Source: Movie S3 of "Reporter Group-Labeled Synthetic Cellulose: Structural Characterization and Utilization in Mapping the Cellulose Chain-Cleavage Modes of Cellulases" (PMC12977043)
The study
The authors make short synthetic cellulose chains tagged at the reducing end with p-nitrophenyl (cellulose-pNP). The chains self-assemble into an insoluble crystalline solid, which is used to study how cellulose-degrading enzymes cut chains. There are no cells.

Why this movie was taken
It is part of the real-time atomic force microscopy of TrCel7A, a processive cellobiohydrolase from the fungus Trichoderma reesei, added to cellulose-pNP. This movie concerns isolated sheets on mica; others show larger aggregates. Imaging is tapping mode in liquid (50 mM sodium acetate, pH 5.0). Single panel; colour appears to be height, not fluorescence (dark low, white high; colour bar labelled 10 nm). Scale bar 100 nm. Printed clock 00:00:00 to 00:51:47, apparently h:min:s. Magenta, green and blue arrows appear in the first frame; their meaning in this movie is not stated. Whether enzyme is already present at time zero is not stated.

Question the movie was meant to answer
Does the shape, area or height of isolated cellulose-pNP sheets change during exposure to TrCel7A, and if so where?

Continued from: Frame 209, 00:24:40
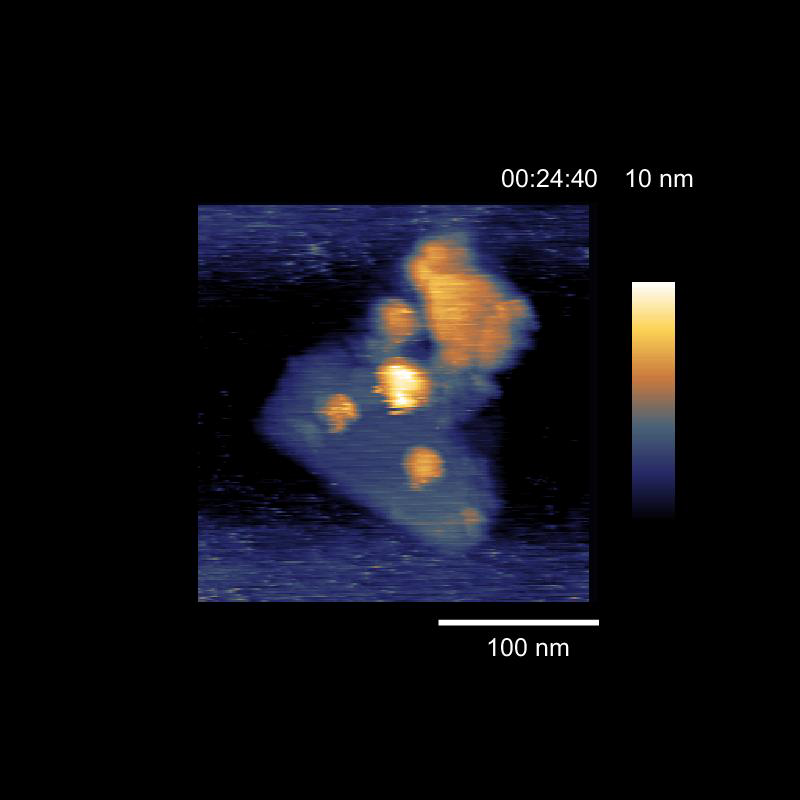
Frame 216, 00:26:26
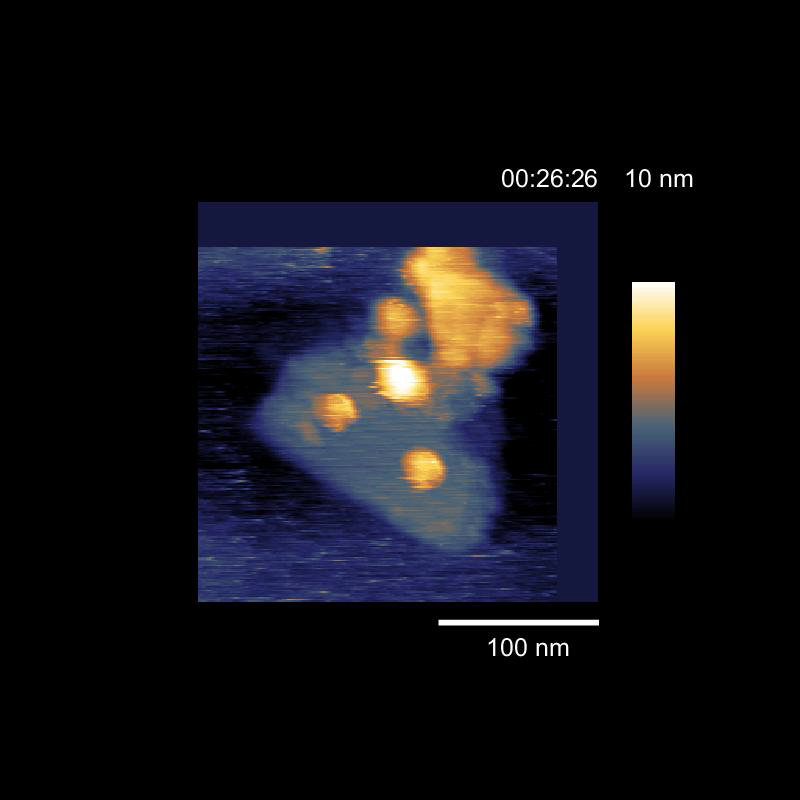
A small deposit at the thin sheet's far end lets go, while the crystal beneath it stays intact. It stands nearly 1 nm above the adjoining sheet at 25:07, sinks over the next few scans, and leaves no trace by 26:14. It stays missing at 26:26, when the surrounding sheet reads higher than at 24:40, so a height offset cannot explain it. Fading over about a minute, with no pit or rim notch left behind, fits a weakly held fragment or protein cluster flattening and desorbing, or being worn away by the tip. TrCel7A cutting its last attachments is possible, but nothing requires it.

The thicker domain's raised spot, about half a nanometre high until about 24:13, also becomes hard to distinguish from its surroundings by 25:34. Two distant features fading in the same minutes may be coincidence, or the tip or its tapping force may have changed.

The corner particle's core keeps its height over the sheet, so its low look at 24:40 was the offset, but its outer patch does not regain its earlier volume. The bridge beside the tallest particle is fuller at 26:26, following the shared rise. The straight margin and notch persist.

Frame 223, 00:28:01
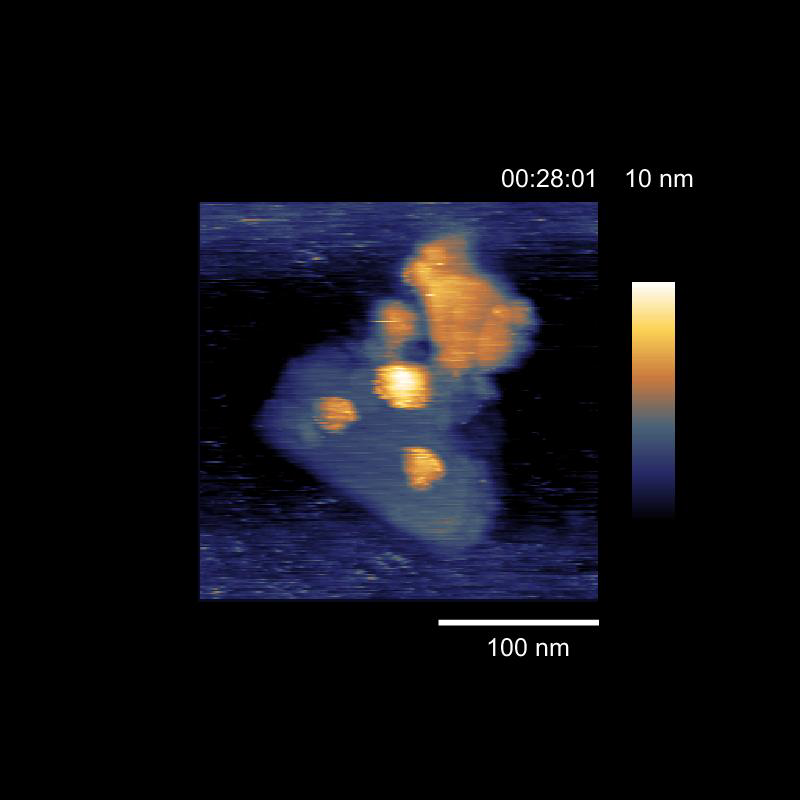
The thin crystal remains undigested at this resolution, and so does the thicker domain. A rounded lobe with a shallow recess beneath it stands out on the domain's outer rim from 27:31, but this contour is not new: both were visible in earlier scans. Measured against the domain's body, the recess stays about 2 nm low before and after 27:31, so it has not deepened. It is better read as a boundary between two pieces of cellulose, or a packing fault, than as an edge being cut back by TrCel7A.

The thin sheet keeps its corner, straight margin and notch without pits. The particle toward its far end turns ragged, partly recovers at 27:31, then looks notched again, which suggests a soft anchored deposit rather than steady erosion. The small far-end deposit has not returned, supporting its real loss. The thicker domain's raised spot stays faint.

At 27:49 the domain's far tip is in view, yet the sheet's far end reads high, so the shared offset probably depends on how much surrounding mica is included rather than on the tip alone.

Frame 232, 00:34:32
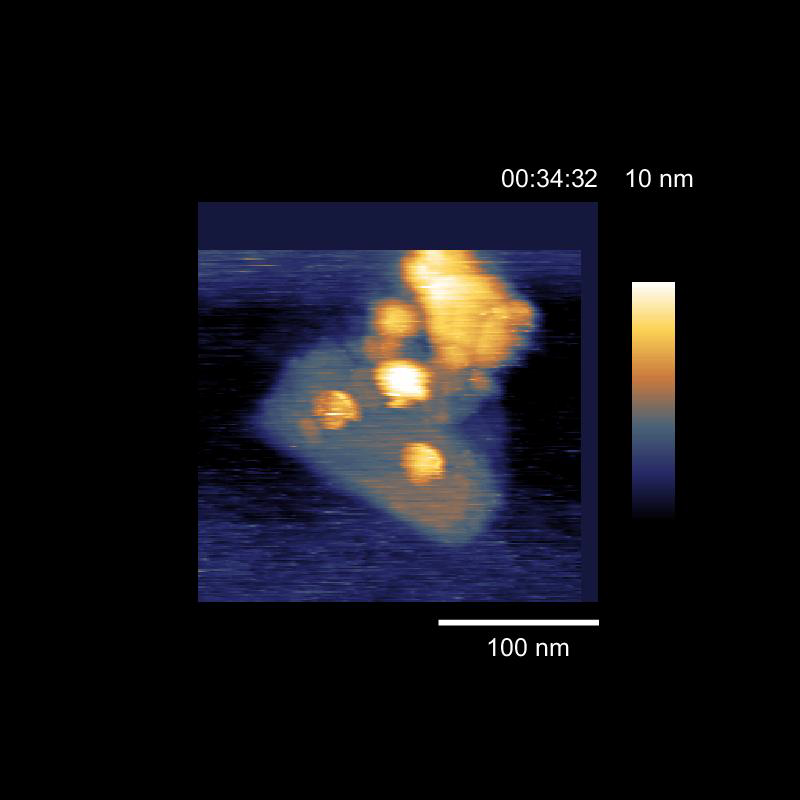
The thin crystal comes through another six and a half minutes without visible digestion, although the clock skips most of the time between 29:15 and 34:20. Its corner, straight margin and notch are still there at 34:32, with no pits. The sheet, thicker domain and particles all read higher in that last scan, so this is the shared offset again, not enzyme coating the surface.

On the low shelf below the thicker domain, beside the notch, an elongated faint deposit looks like a more compact raised spot at 34:20 and 34:32. Its height above the adjoining sheet is about the same as before the skip, roughly 0.6 nm, and a compact spot was seen there near 21:00 as well, so this is more likely a change in outline than newly bound TrCel7A.

The thicker domain's rim lobe and recess persist without deepening, which argues against edge digestion there. The particle toward the sheet's far end is rounded again, so its notch was not lasting loss.

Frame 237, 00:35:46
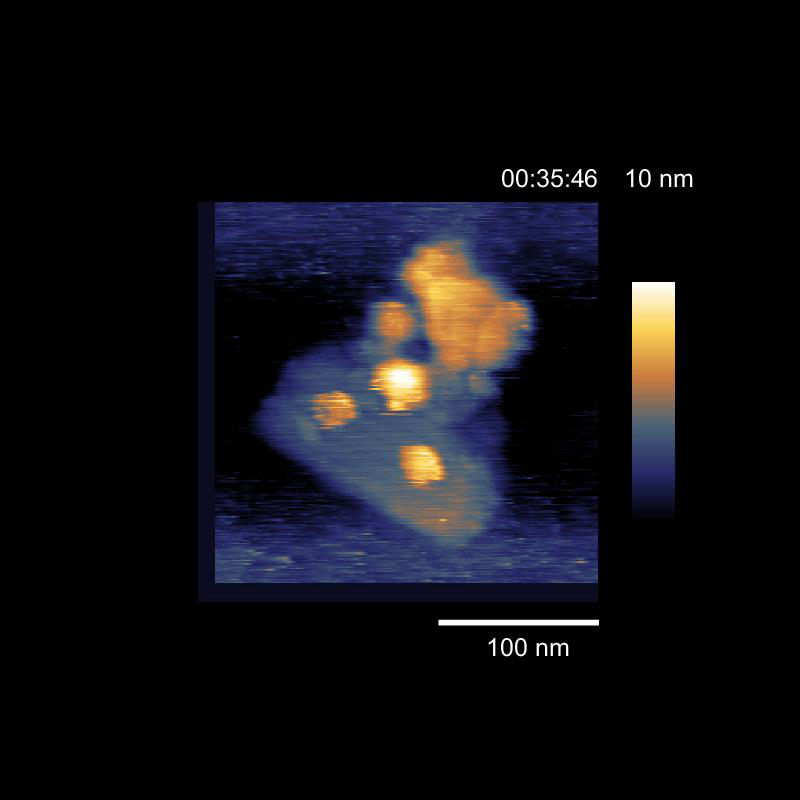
The thin crystal again shows no demonstrable digestion over these 74 seconds. It reads lower by 34:50, high again at 35:34 and low at 35:46, and the thicker domain and particles largely follow. Removed chains could not return, so the sheet's apparent shrinkage near its corner is the height offset. Its straight margin and notch persist without pits, and the thicker domain's rim recess has not deepened.

The compact spot on the low shelf stays at its site in every scan, fading and strengthening with the offset. That makes a passing contact less likely and fits an anchored fragment or dwelling TrCel7A; it does not travel.

The tallest particle changes most in outline: its lower side is streaked and briefly split at 35:34, then looks drawn out and undercut at 35:46. Its top stays high and in place, so a soft clump deforming under the tip fits better than erosion, though enzymatic loosening of its base cannot be excluded.

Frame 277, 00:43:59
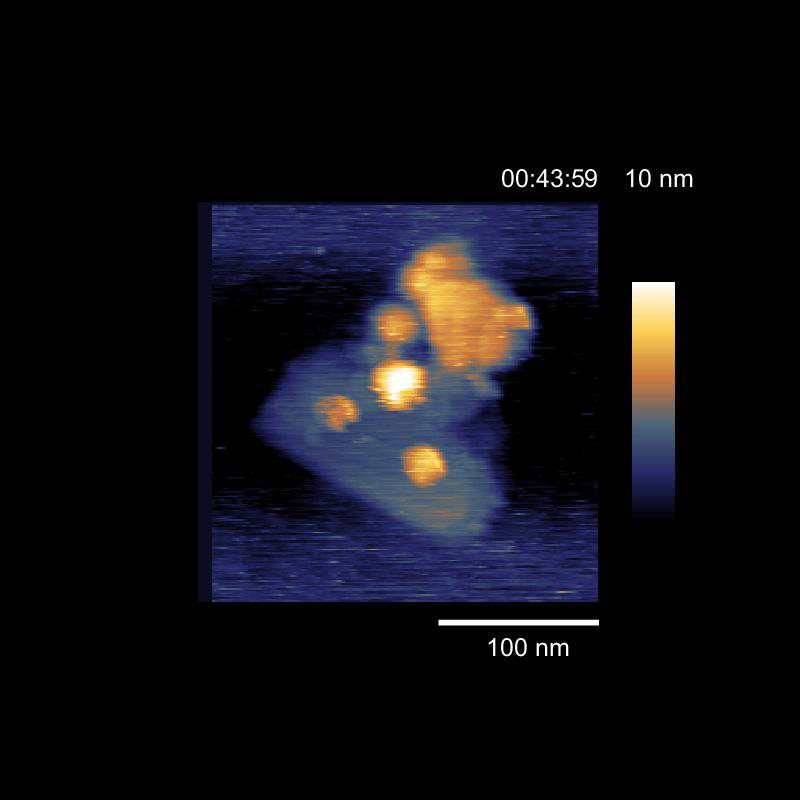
The thin crystal remains undigested at this resolution after eight more minutes, but the particle near its corner slowly loses or rearranges material. Its outer side becomes low and ragged by 38:26, and a bite in its lower side is clear from 39:52. Both persist at 42:33, when the surrounding sheet reads higher, and measured against that sheet its volume falls by roughly 15% over the interval, so the offset alone cannot explain it. TrCel7A eroding loosely packed cellulose would fit, as would protein desorbing or the tip reshaping a soft clump. The sheet beneath keeps its corner, straight margin and notch, without pits.

The tallest particle's undercut side has filled in by 37:12, supporting deformation over erosion.

At 43:59 the recess beneath the thicker domain's rim lobe looks sharper than at 42:33. Its depth below the domain's body is unchanged, about 1.6 nm, while the lobe above it reads slightly higher, so the contrast grows without material being lost. The neighbouring shelf spot looks elongated again, as it has before.

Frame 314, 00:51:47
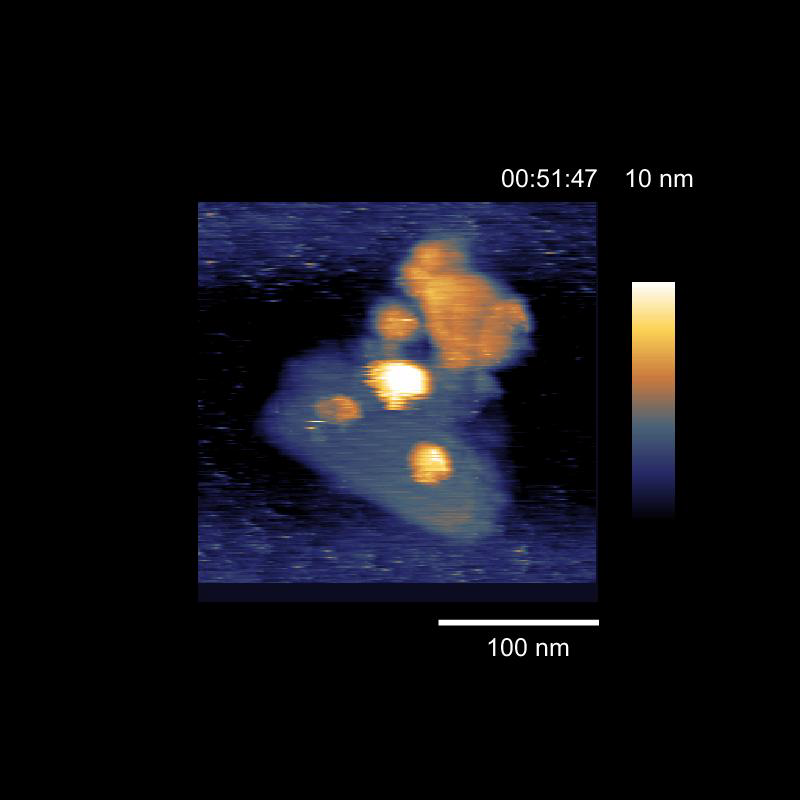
The thin crystal reaches the end of the recording without visible digestion: its corner, straight margin and notch remain, with no pits. Upright packing could explain this if neighbouring chains hold the reducing ends too tightly for TrCel7A to thread, but the movie cannot test that, and losing scattered chains could go unseen.

The main event is at the corner particle. It partly refills by 45:13 and is ragged by 47:53, but between 49:32 and 49:56 it abruptly loses about a quarter of its volume, mostly from the outer side, and it stays near that lower volume through 51:47. The sheet beside it does not drop to match. So sudden a loss fits a loose piece detaching or being knocked off, and bright streaks beside the particle at 51:35 and 51:47 suggest that the tip is disturbing what remains. TrCel7A erosion remains possible.

The recess beneath the thicker domain's rim lobe looks sharper again at 51:35 and 51:47, but its depth is within the range of the preceding scans and slightly shallower than at 43:59, so it is not evidence of edge digestion. No particle slides along the crystal.

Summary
Short p-nitrophenyl-tagged cellulose chains pack into crystals. TrCel7A normally threads a chain by its reducing end and cuts off cellobiose, so digestion should appear as edge retreat, pitting or lowering. The crystals held their form through a first run to 11:15. The clock then restarted, probably after enzyme addition, which the frames do not confirm. In the 51:47 second run, the thin sheet (about 3–4 nm) kept its corner, straight margin and notch, without visible pits. The thicker domain (about 6 nm) also persisted. The recess on its outer rim was already present in the first frame and did not deepen through the second run.

Surface deposits changed most. Across the gap the corner particle nearly doubled its footprint, bodies appeared at the far end, and a spot about 1 nm high appeared on the thicker domain. Most of this then left: the far-end rim body by 8:16, the far-end remnant by 26:14, the domain spot at about the same time. The corner particle shrank in steps, the last between 49:32 and 49:56. No particle slid along the crystal. Most apparent thinning was a shared, reversible height offset.

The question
The movie answers partly. It shows no lasting change in the shape, area or height of the isolated sheets beyond scan-to-scan variation. The main part of the thin sheet covers about 6,200 nm² at the start and 6,100 nm² at the end, a difference within scan-to-scan scatter; a margin retreat of 2 nm all round would have removed about 6%. The sheet's readings dip and recover together with the thicker domain's (17:42 to 17:54; 34:32 to 35:46), which chain removal could not do. Lasting local loss is confined to deposits, chiefly those that appeared across the gap.

The movie cannot show that TrCel7A was present, active or bound. Scattered chain loss would be missed, and this is one assembly. By contrast, in the same study's movie of a larger aggregate a lobed mass wears down to a flat facet within about 50 minutes, though those frames do not show whether enzyme or the tip removes it.

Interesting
1. Deposits appeared at several sites at once across the gap, then largely left over the next 50 minutes, with the surface returning toward its first-run look. This could be reversible enzyme adsorption at favoured sites, or loose cellulose. Confidence is high that the material arrived and left, low on its identity. The tallest particle also dropped by about 2 nm across the gap and recovered slowly, so a drifting tapping force may contribute. Compare buffer, inactive TrCel7A and active TrCel7A, and vary tip force.

2. The thicker domain's rim lobe gained a 3 nm bump in the first run, lay nearly 2 nm below the domain's body after the gap, then climbed back almost level by the end. Digestion would lower it, so a flexible flake or mobile deposit fits better, and might be where an enzyme first frees a chain. Confidence is moderate that the site is real, low on mechanism. Image it faster, with different scan directions and forces, without enzyme and then with it.

3. The thicker domain stands about 3.3 nm above the thin sheet, close to the sheet's own apparent height, so it may be two stacked layers. X-ray scattering of enzymatically made p-nitrophenyl cellulose gave 3.7 nm lamellae, about seven glucose units (PMC11322998), which fits one chain length per layer. Stacking could bury chain ends and alter enzyme access. Confidence is moderate, because mica beside the sheet falls below the height scale. Measure step heights against bare mica across many crystals, use electron diffraction to find chain orientation, and compare p-nitrophenyl or sugar release from each type.

